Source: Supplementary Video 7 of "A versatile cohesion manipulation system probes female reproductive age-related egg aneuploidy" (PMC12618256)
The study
The authors engineered mice in which the meiotic cohesin REC8 carries a C-terminal FKBP12(F36V)-mClover3 tag, so that it can be imaged and degraded in live oocytes and eggs with a small molecule (dTAG-13) or with nanobodies, and they follow how the chromosomes behave.

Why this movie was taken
It is the control for nanobody-based degradation (TRIM-Away). A metaphase II-arrested egg from a REC8-FKBP12(F36V)-mClover3 mouse, expressing TRIM21, was microinjected with mRNA encoding a Gephyrin nanobody; the matching test eggs received a GFP nanobody, which recognises the mClover3 tag on REC8. Single panel: chromatids labelled with H2B-mScarlet, in grey; no other part of the egg is labelled. Confocal stacks of about 40 µm (sections 1.5 µm apart) were taken every 6 min; the text does not say whether the frames are projections. The printed clock runs from 0 (start of imaging) to 210 min. Scale bar 10 µm.

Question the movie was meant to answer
How are the chromatids arranged in this control egg, and does their arrangement, spread or position change over the imaging period?

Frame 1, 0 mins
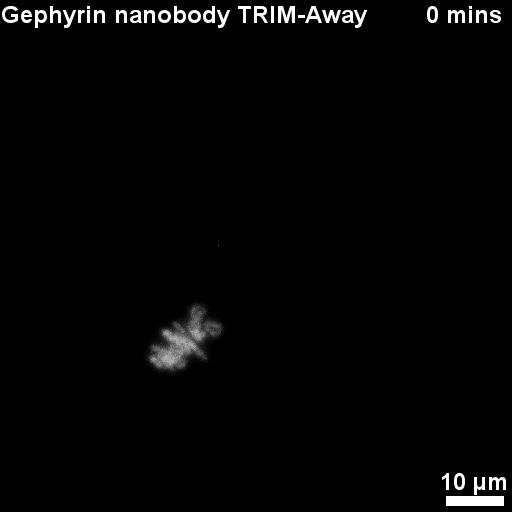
The egg is arrested at metaphase II, with chromosomes that are still pairs of sister chromatids, gathered in one cluster. From other work, REC8 cohesin that survived anaphase I around the centromeres holds these sisters together, so spindle microtubules pulling them toward opposite poles build tension instead of separating them. EMI2 restrains the APC/C, which keeps separase inactive until fertilisation; only then is REC8 normally cleaved and the sisters released.

TRIM-Away bypasses that control: TRIM21, a ubiquitin ligase, is brought to whatever the nanobody binds and sends it to the proteasome. Here the nanobody recognises gephyrin, best known as a synaptic scaffold, so REC8 should be spared. The egg therefore tests whether injection, TRIM21 and imaging by themselves disturb the chromatids.

At the start, H2B-mScarlet shows a single group about 13 µm long, with rod-like arms projecting across its long axis, as expected of a metaphase plate seen roughly side-on. The spindle, unlabelled, probably runs across that axis. The chromosomes at one end splay a little from their neighbours, but none lies far away and there are no two separating sets. This fits intact cohesion, although individual sister pairs and REC8 itself cannot be seen.

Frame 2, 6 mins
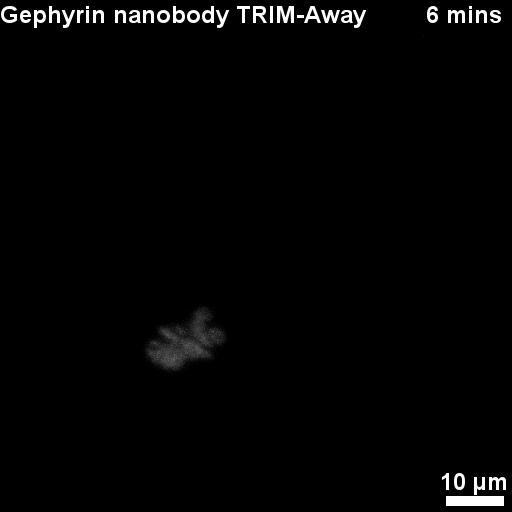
The egg remains arrested, with its chromosomes in one group and no sign that sister chromatids are parting. The same arms can be followed from the previous time point: the long rod across the middle, the dense group at one end and the two splayed chromosomes at the other. The whole group has turned together by roughly 10–15°, while its centre moved less than 0.5 µm and its length stays near 13 µm. A coherent turn like this probably means that the spindle, or the entire egg, rotated. Loss of cohesion would instead be expected to let single chromatids move independently and scatter.

The splayed chromosomes remain next to the plate, and the outermost one now shows less of a gap from its neighbours, which may be only a change in viewing angle. H2B-mScarlet is much dimmer over all chromosomes at once, more likely from focus, bleaching or display scaling than from histone loss. Six minutes is too short to judge long-term stability.

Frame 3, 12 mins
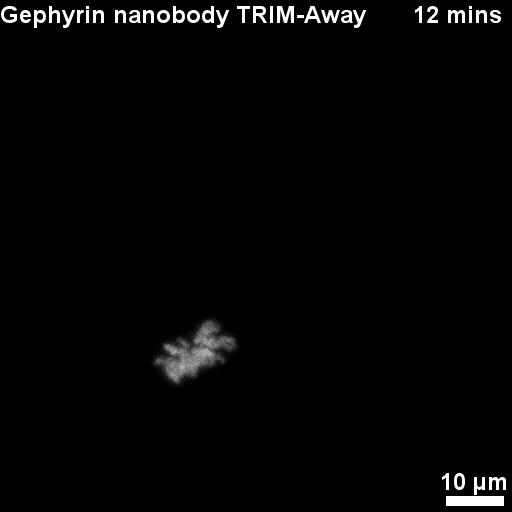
The egg holds its metaphase II arrangement while the whole chromosome group shifts about 2.4 µm without breaking up. The group is still roughly 13–14 µm long, and its long axis swings back by about 5–10°, undoing much of the turn seen at 6 min; the two splayed chromosomes remain attached at the same end. Because they all travel together, the spindle or the entire egg probably moved, or the stage drifted; with no spindle or cortex labelled, these cannot be told apart. Sisters losing cohesion would be expected to move individually instead.

Within the group, the dense end now shows separate arms projecting from both sides of a compact middle, and the long rod is no longer clear as one piece. Chromosomes may have shifted slightly on their microtubules, but a tilt or a change of focus could equally explain this, so it is not evidence of sister separation. H2B-mScarlet has brightened again, which argues against bleaching or histone loss as the cause of the earlier dimming.

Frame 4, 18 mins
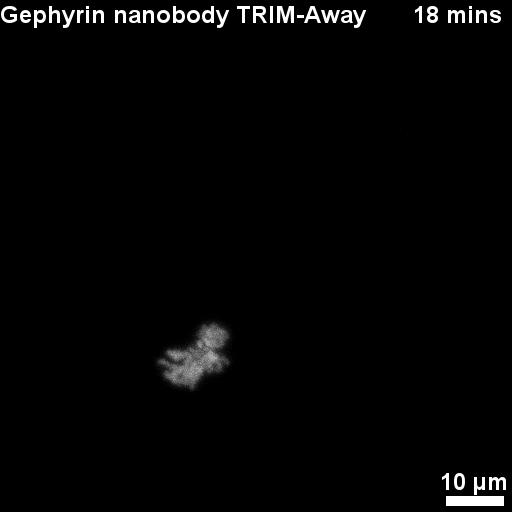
The egg remains in metaphase II arrest, but one end of its chromosome group has rearranged. The two splayed chromosomes no longer point in different directions. In their place is a rounded mass about 5 µm across, joined to the rest by a narrow neck. They have probably come to overlap, either because microtubules repositioned them or because the spindle tilted and now shows them from another angle; H2B-mScarlet alone cannot decide.

Some turning is likely, since the arms at the opposite end and the group's long axis have both swung the same way, the axis by roughly 5–10°, while the group's centre has moved less than about 1 µm. The change at the splayed end looks larger than a flat rotation would produce, so tilt or local movement must contribute.

No chromatid has left the group, and its length is still about 13–14 µm. The neck is not evidence of anaphase: the two parts are unequal and still connected. Sister cohesion therefore appears intact, though this end deserves watching.

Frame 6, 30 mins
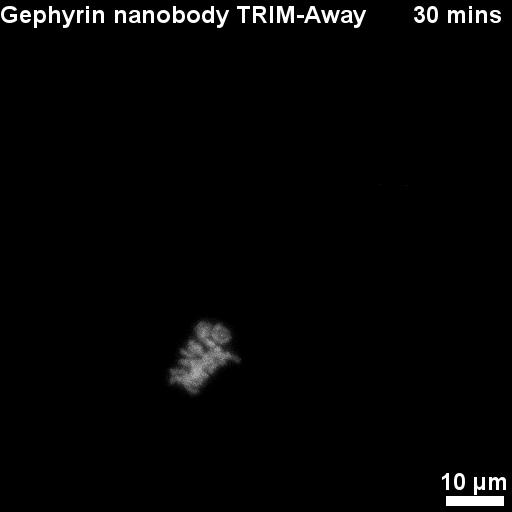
The egg stays in metaphase II arrest, and the plate's comb-like order is clearer. Several arms project in parallel from one side of a compact middle, and a thinner one projects from the other, as expected of chromosomes held near the spindle equator with their arms free.

The end flagged earlier has opened into two rounded bodies, each about 3 µm across, touching and lying roughly across the plate's long axis. They are probably the two splayed chromosomes, overlapped before and now seen side by side, which fits the overlap suggested for the rounded mass. They could instead be parts of one chromosome; without a centromere or REC8 signal, even sister chromatids beginning to part cannot be strictly excluded.

Neither body has left the group, whose length remains about 13 µm, and no other pairs are separating. The long axis has turned roughly 15° more, so spindle rotation with tilt probably explains much of the changed outline, although microtubules may also have moved the end chromosomes locally.

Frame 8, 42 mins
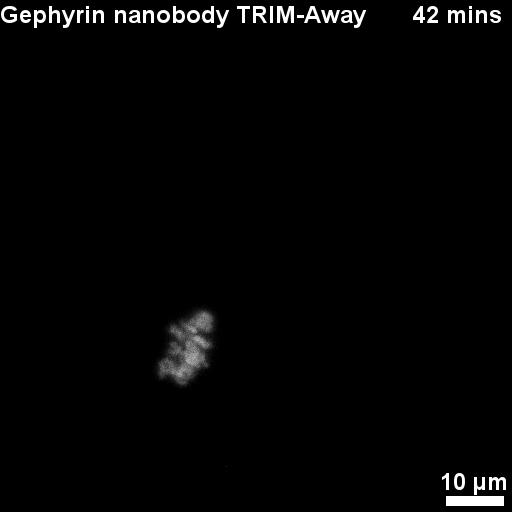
The egg is still arrested at metaphase II, and its end chromosomes give no sign of moving apart. The two rounded bodies merge into a single cap by 36 min, and at 42 min only one body about 3 µm across stands out, joined to its neighbours. Overlap as the spindle turns or tilts is the likelier reading, though one chromosome could have been moved inward by microtubules. Staying together does not by itself prove that sisters are joined: in eggs with partly degraded REC8, most single chromatids stayed near the spindle equator (PMC9858517).

The whole group has travelled about 3 µm over these 12 min, turned modestly and kept its 13–14 µm length, which points to movement of the spindle, egg or stage. Within it, the long side arm has disappeared from view, while shorter rods and dark gaps, including one near the opposite end, make the plate look looser. Tilt could expose such gaps, or chromosomes may be shifting locally on their microtubules. No chromatid has escaped and no second set has formed, so cohesion probably still holds.

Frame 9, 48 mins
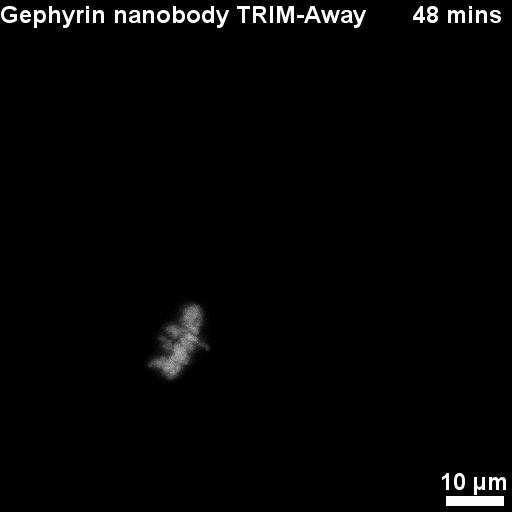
The egg remains in metaphase II arrest, and the looser look of its plate at 42 min has not led to scattering. Most chromosomes now form a narrow, continuous bar, while two dimmer rods lie loosely along one side of its middle, set off by small dark gaps but still touching it. Mouse chromosomes have their centromeres near one end, so this fits kinetochores held near the spindle equator while the arms stay free to swing; the two rods could also be chromosomes slightly out of line.

One thin arm, about 2–3 µm long, sticks out from the opposite side of the middle, probably the end of the short rod seen there before. A tapered arm extends from the far end. Both join the plate, so neither is an escaped chromatid. The cap at the other end has lengthened along the plate, perhaps as overlapping chromosomes came into view.

The group moved roughly 1.5–2 µm but kept its length near 13–14 µm and almost the same axis. Tilt plus small arm movements probably explains most of this, since no chromosomes have spread toward opposite poles.

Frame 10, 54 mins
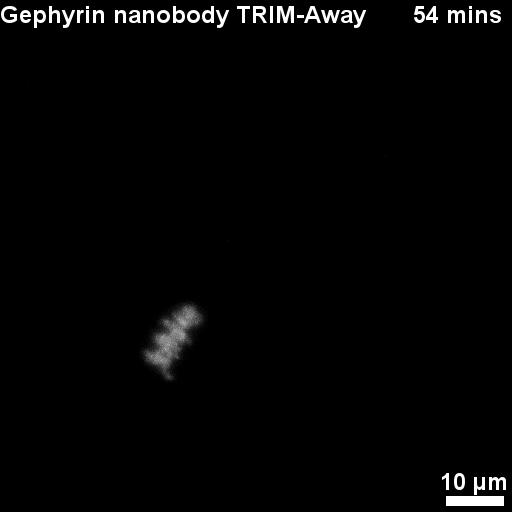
The egg remains in metaphase II arrest, and its chromosomes now form a tighter plate. The small rods that lay loosely beside the middle at 48 min have merged with the central bar, closing most of the dark gaps, and the thin arm opposite them is no longer visible. Its disappearance fits an arm that swung or tilted out of view while its centromere stayed with the others, rather than a chromatid leaving.

At the far end, the dense tip has given way to a broad body carrying a new, thin tail about 3 µm long. This is probably one chromosome's arm, exposed as its neighbours shifted or the spindle tilted. It remains attached, but an end-on chromosome being pulled slightly outward cannot be excluded.

The main bar has turned roughly 10° while its centre moved about 1.6 µm, so the spindle or the entire egg probably both turned and shifted, although stage drift could contribute to the shift. No second chromatid set has formed, which still favours intact cohesion.

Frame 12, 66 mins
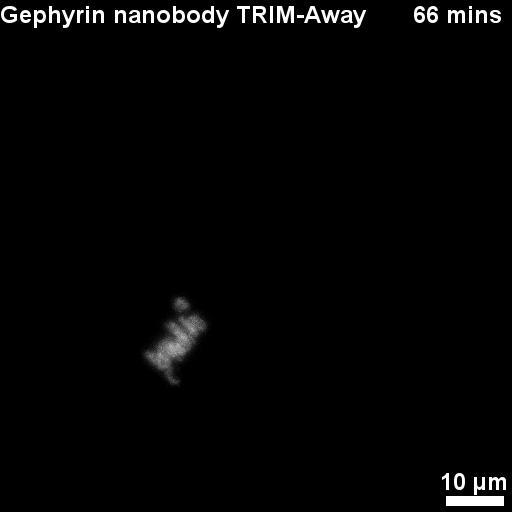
The egg's metaphase plate has held, but one chromosome body has come away from its end, the first to stand apart from the group. It first bulges from the cap at 60 min, still touching its neighbours. By 66 min it is a rounded body about 2.5 µm across, with a dark gap of under 1 µm. It lies level with the plate's end and more than 3 µm off to one side, so microtubules have probably moved it toward one spindle pole.

The body carries about 5% of the H2B-mScarlet signal, the share expected of one whole chromosome among the egg's 20, sisters still joined. That is only suggestive, because chromosomes differ in size and overlap within the plate inflates the share; a single chromatid remains possible, and if this is one optical section a link may lie out of focus.

The remaining chromosomes form parallel rods across the plate, which has turned roughly 5–10°, while the tail at the far end stays attached. No opposite partner or second set has appeared, so general loss of cohesion is unlikely, though a single pair separating remains possible.

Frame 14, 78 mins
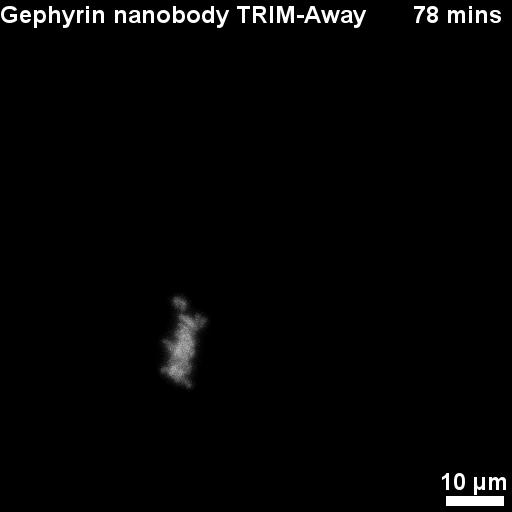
The egg remains in metaphase II arrest, and its outlying chromosome body now looks less like one moving toward a spindle pole. The plate turns about 20° by 72 min and roughly 8° further by 78 min. The body barely shifts, so it ends closer to the line of the plate, its sideways offset reduced from about 3.5 to 2 µm. Its gap has narrowed to a faint bridge, and it looks drawn out toward the plate. This fits a whole chromosome, its sisters still joined, being brought back toward the equator by microtubules; the plate turning or tilting beside a nearly still body could produce the same view. The pole-directed movement suggested at 66 min therefore needs caution.

At the same end, a knob projects to the plate's other side. It could be a partner chromatid, but it remains attached and lies where the plate's end already was, so a neighbouring chromosome's arm is likelier.

The thin tail at the far end has shortened to a taper, and the other chromosomes form one continuous plate, arguing against general loss of cohesion.

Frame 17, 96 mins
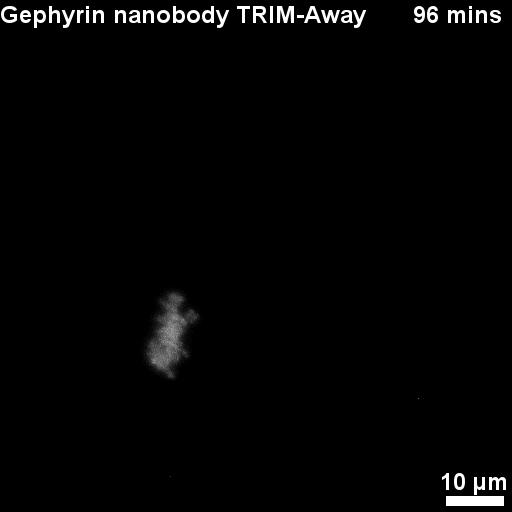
The egg stays in metaphase II arrest, and its outlying chromosome body appears to rejoin the plate. A clear gap reopens at 84 min, so the faint bridge at 78 min was not yet a lasting return. The plate keeps turning, and by 90 min the body lies in line with its long axis and touches its neighbours; at 96 min a broad neck joins them. Microtubules probably brought it back as a whole chromosome, although tilt could place another chromosome across the gap.

The knob on the plate's side is seen at 84 min as the end of a rod crossing the plate, which supports a neighbouring chromosome's arm over a partner chromatid. It later becomes a rounder, dimmer body about 2 µm across on a narrow link, so a chromosome drawn slightly poleward remains possible.

Between 90 and 96 min the group shifts about 2.5 µm and turns back roughly 10°, while its far end broadens and its rods blur, probably through tilt or focus. No second set forms, so cohesion still appears largely intact.

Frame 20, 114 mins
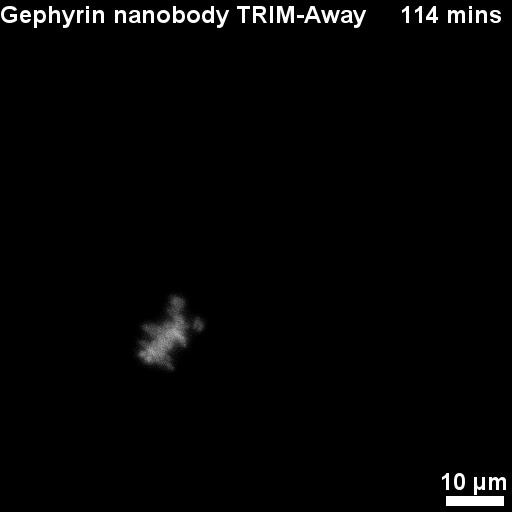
The egg remains in metaphase II arrest, but chromosomes at one end of its plate still move poorly aligned with the rest. The knob beside the plate stays joined at 102 min and comes to lie against the former outlier at 108 min. By 114 min a body about 2 µm across stands clear, with a gap of roughly 1 µm, while the former outlier is still connected by a column. Because the two touched, their identities cannot be followed with certainty, but the detachment weakens my 96-min reading of the knob as merely a neighbour's arm.

The two bodies now flank the plate's long axis about 5 µm apart, so a separated sister pair is possible. The loose body carries only about 2.5% of the H2B-mScarlet signal, half the share of the 66-min outlier, which suits a single chromatid or one of the smaller whole chromosomes. Two chromosomes being pulled and realigned by microtubules, with tilt contributing, would explain their earlier approach and unequal shapes equally well.

The main bar has turned roughly 25–30° and its attached arms stand out on both sides. No second set forms, arguing against widespread cohesion loss.

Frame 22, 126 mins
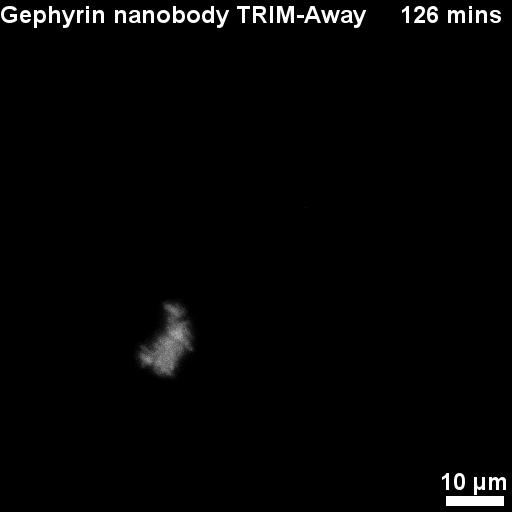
The egg remains in metaphase II arrest and has gathered its loose chromosome body back to the plate. By 120 min no body stands apart: where one lay clear at 114 min, a small body now touches the plate's edge, about 2–3 µm further in, and the end chromosome sits closer too. Microtubules probably drew both toward the equator, though tilt could hide a remaining gap. The return does not show that the body was a whole chromosome: in mouse eggs with partly degraded REC8, about 62% of misaligned chromatids were also brought back to the equator within 3 h (PMC9858517).

At 120 min parallel rods cross a compact plate. By 126 min the end chromosome stands out again as an oblique rod about 4 µm long on a narrow neck, so its alignment is still unsettled. A small cluster now also juts from the far end, still attached, while the main bar looks steeper and broader, probably partly from spindle rotation and tilt. The group stays near 13 µm long, without a second set, favouring largely intact cohesion.

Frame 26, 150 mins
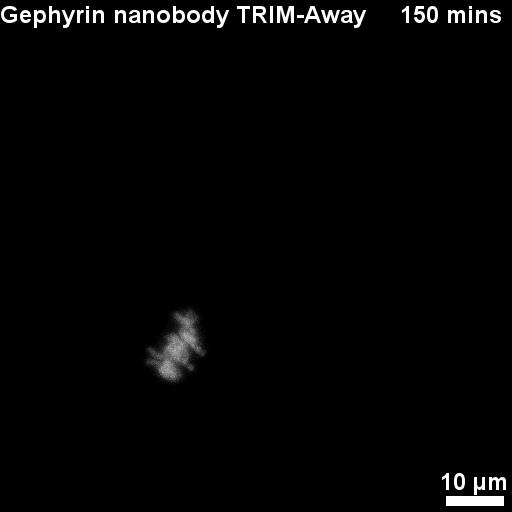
The egg holds its chromosomes in a metaphase II plate, now better ordered than at any time since one end began to loosen. By 132 min the oblique end chromosome has a broader connection to its neighbours, and the cluster jutting from the far end appears as the tip of a bar crossing the plate, so it was probably chromosome arms rather than an escaping chromatid. The plate is compact at 138 min, and by 144 min parallel rods cross it, as expected of chromosomes held at the equator with their arms roughly along the spindle axis.

At 150 min dark gaps widen between these rods and thin arms stand out on both sides, all still joined to the plate. The end chromosomes form a V on a narrower neck, either splayed arms or two overlapping chromosomes. Microtubules probably keep shifting them, with tilt contributing. Length stays near 12–13 µm and nothing detaches, which favours cohesion intact for most chromosomes, although a single chromatid realigned within the plate would be hard to tell from its neighbours.

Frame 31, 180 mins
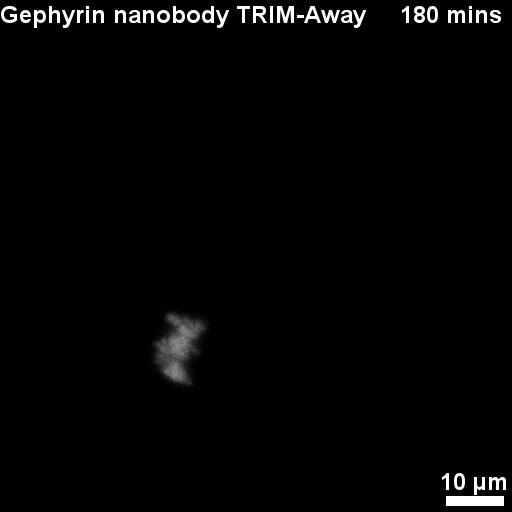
The egg remains in metaphase II arrest and keeps its chromosomes in one plate while the ends go on rearranging. By 156 min the V at the unsettled end has become a single body in line with the plate. Its narrow neck then broadens, and by 174 min the end is a blunt, well-joined part of a compact plate. At 180 min it opens again into a thin arm on one side and a broader one on the other, spanning about 6 µm but meeting in the middle. This fits chromosomes whose arms point toward opposite poles while their centromeres stay near the equator, although two overlapping chromosomes are possible.

A small knob beside the far end at 156–162 min is probably the tip of the thin arm seen there at 150 min; it is lost from view by 168 min, through tilt or arm movement. That end then tapers to a wedge. The plate swings about 15° at 162 min, comes most of the way back by 174 min and ends turned by roughly 10–15°, its length staying between 11 and 14 µm. Nothing visibly escapes and no second set forms, so cohesion probably still holds.

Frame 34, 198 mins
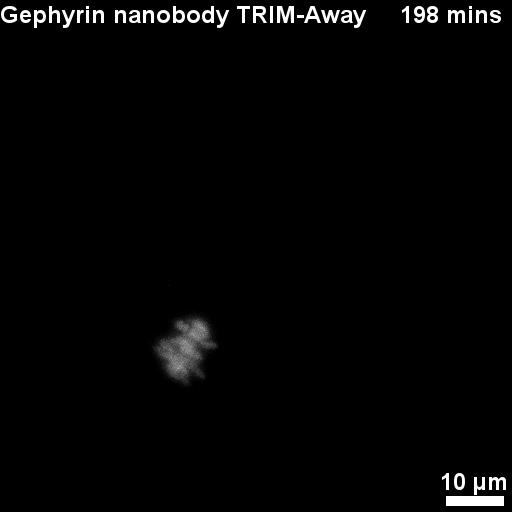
The egg remains in metaphase II arrest, its chromosomes still in one plate that now looks broader and more open. At 186 min the plate is a narrow bar with the V-shaped end drawn closer to it. From 192 min the middle and far end widen, and by 198 min thick oblique rods lie side by side, with two thin arms, roughly 2 µm long, projecting from one side.

The group stays near 12 µm long while its axis turns by roughly 10–20°. The spindle has probably rotated and tilted, showing the plate more obliquely. Chromosomes loosening on their microtubules could also contribute.

At the unsettled end, the thin arm of the V now looks like a small knob, joined to a rounded body about 3 µm across. It may be a foreshortened arm or a second chromosome; a parting sister cannot be strictly excluded. No body stands clear and no second set has formed, whereas widespread cohesion loss would be expected to scatter single chromatids.

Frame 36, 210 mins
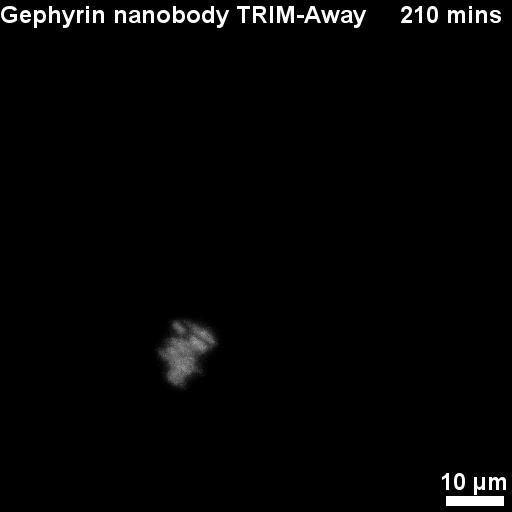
The egg ends the recording in metaphase II arrest, its chromosomes in one group about 12 µm long. At 204 min, oblique parallel rods stand out across almost the whole plate; by 210 min the middle looks smoother and the far end narrower, while the thin side arms largely disappear. Tilt and arm movements probably account for most of this.

At the unsettled end, the rounded body resolves into two parallel rods, probably neighbouring chromosomes or arms that overlapped at 198 min. The knob beside them is more distinct, joined at most by faint signal. Being roughly in line with one rod, it could be that chromosome's other arm, but a parted sister remains possible.

Over 210 min, microtubules probably moved chromosomes locally while the plate turned and shifted, with no sustained spreading or second set. This argues that injection, TRIM21 and imaging alone do not cause widespread cohesion loss, although H2B-mScarlet cannot exclude one separated pair.

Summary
In a metaphase II egg, centromeric REC8 cohesin is known to hold sister chromatids together against microtubule pull, and EMI2 keeps separase inactive until fertilisation. The gephyrin nanobody should not direct TRIM21 to REC8, so cohesion should persist here.

The egg kept its chromosomes essentially in one plate from 0 to 210 min, 13–14 µm long at first and 11–12 µm at the end, reaching 15–16 µm only while an outlying body lay beyond one end (72–90 min). The plate wandered by several micrometres and turned back and forth, probably with the spindle, the egg or stage drift. Rod-like arms projected from it and changed outline, clearly at 30, 144 and 192–204 min.

One end stayed unsettled. A chromosome body stood apart at 66 and 84 min and was joined again by 90–96 min; a smaller body stood clear at 114 min, and none did by 120 min. Microtubules probably displaced and realigned these bodies, although tilt contributes. At 210 min a small knob lay beside two parallel rods, joined at most faintly. No anaphase-like separation into two sets appeared.

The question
The movie answers this partly: clearly for the whole group, not for individual sister pairs. The chromatids begin as one plate with projecting arms (0 min) and remain one group at 30, 126 and 210 min. The area they span does not grow (about 85 µm² early, 73 µm² late), whereas in the matching GFP-nanobody egg it rises from about 140 to over 200 µm² as many single chromatids scatter. Their position and orientation change, mostly together, while local arrangement changes at one end: bodies separate at 66 and 114 min, then appear to rejoin by 96 and 120 min. This argues against widespread cohesion loss from injection, TRIM21 or imaging. Without REC8, centromere or spindle signal, one separated pair cannot be excluded, particularly at 114 and 210 min. One egg also cannot show how typical this is.

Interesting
1. Chromosomes at one end repeatedly left and rejoined the plate (60–126 min). They may have unstable kinetochore attachments; in other mouse eggs more than 20% of attachments at metaphase II were merotelic or lateral (PMC6680117). Alternatively, one pair may have lost cohesion: the 114-min body carried only about 2.5% of the H2B signal, half that of the first outlier, and stray single chromatids often realign too (PMC9858517). A DMSO-treated REC8-tagged egg from the same study also shows bodies standing apart at 65–105 min that rejoin afterwards, so such excursions do not require the gephyrin nanobody. I am moderately sure of the excursions, but not of the cause. Following labelled sister centromeres and microtubules in 3D would separate these; eggs without the REC8 tag would test its effect.

2. The plate turned and shifted largely as a unit. In another DMSO control egg the plate wandered about 5 µm relative to the polar body chromosomes, so drift need not explain such motion. Arp2/3-driven flow, which pushes the metaphase II spindle toward the cortex (PMC8448345), could contribute. I am confident of the motion and unsure of its source here, where no fixed landmark is visible. Imaging spindle and cortex with fixed fiducials, then perturbing Arp2/3, would test it.

3. Arms appeared and vanished while the plate persisted. They may swing freely because arm cohesion is lost at anaphase I, with centromeres held near the equator. This is a tentative guess, since tilt gives similar views. Faster 3D imaging with centromere markers would measure arm movement relative to the spindle.

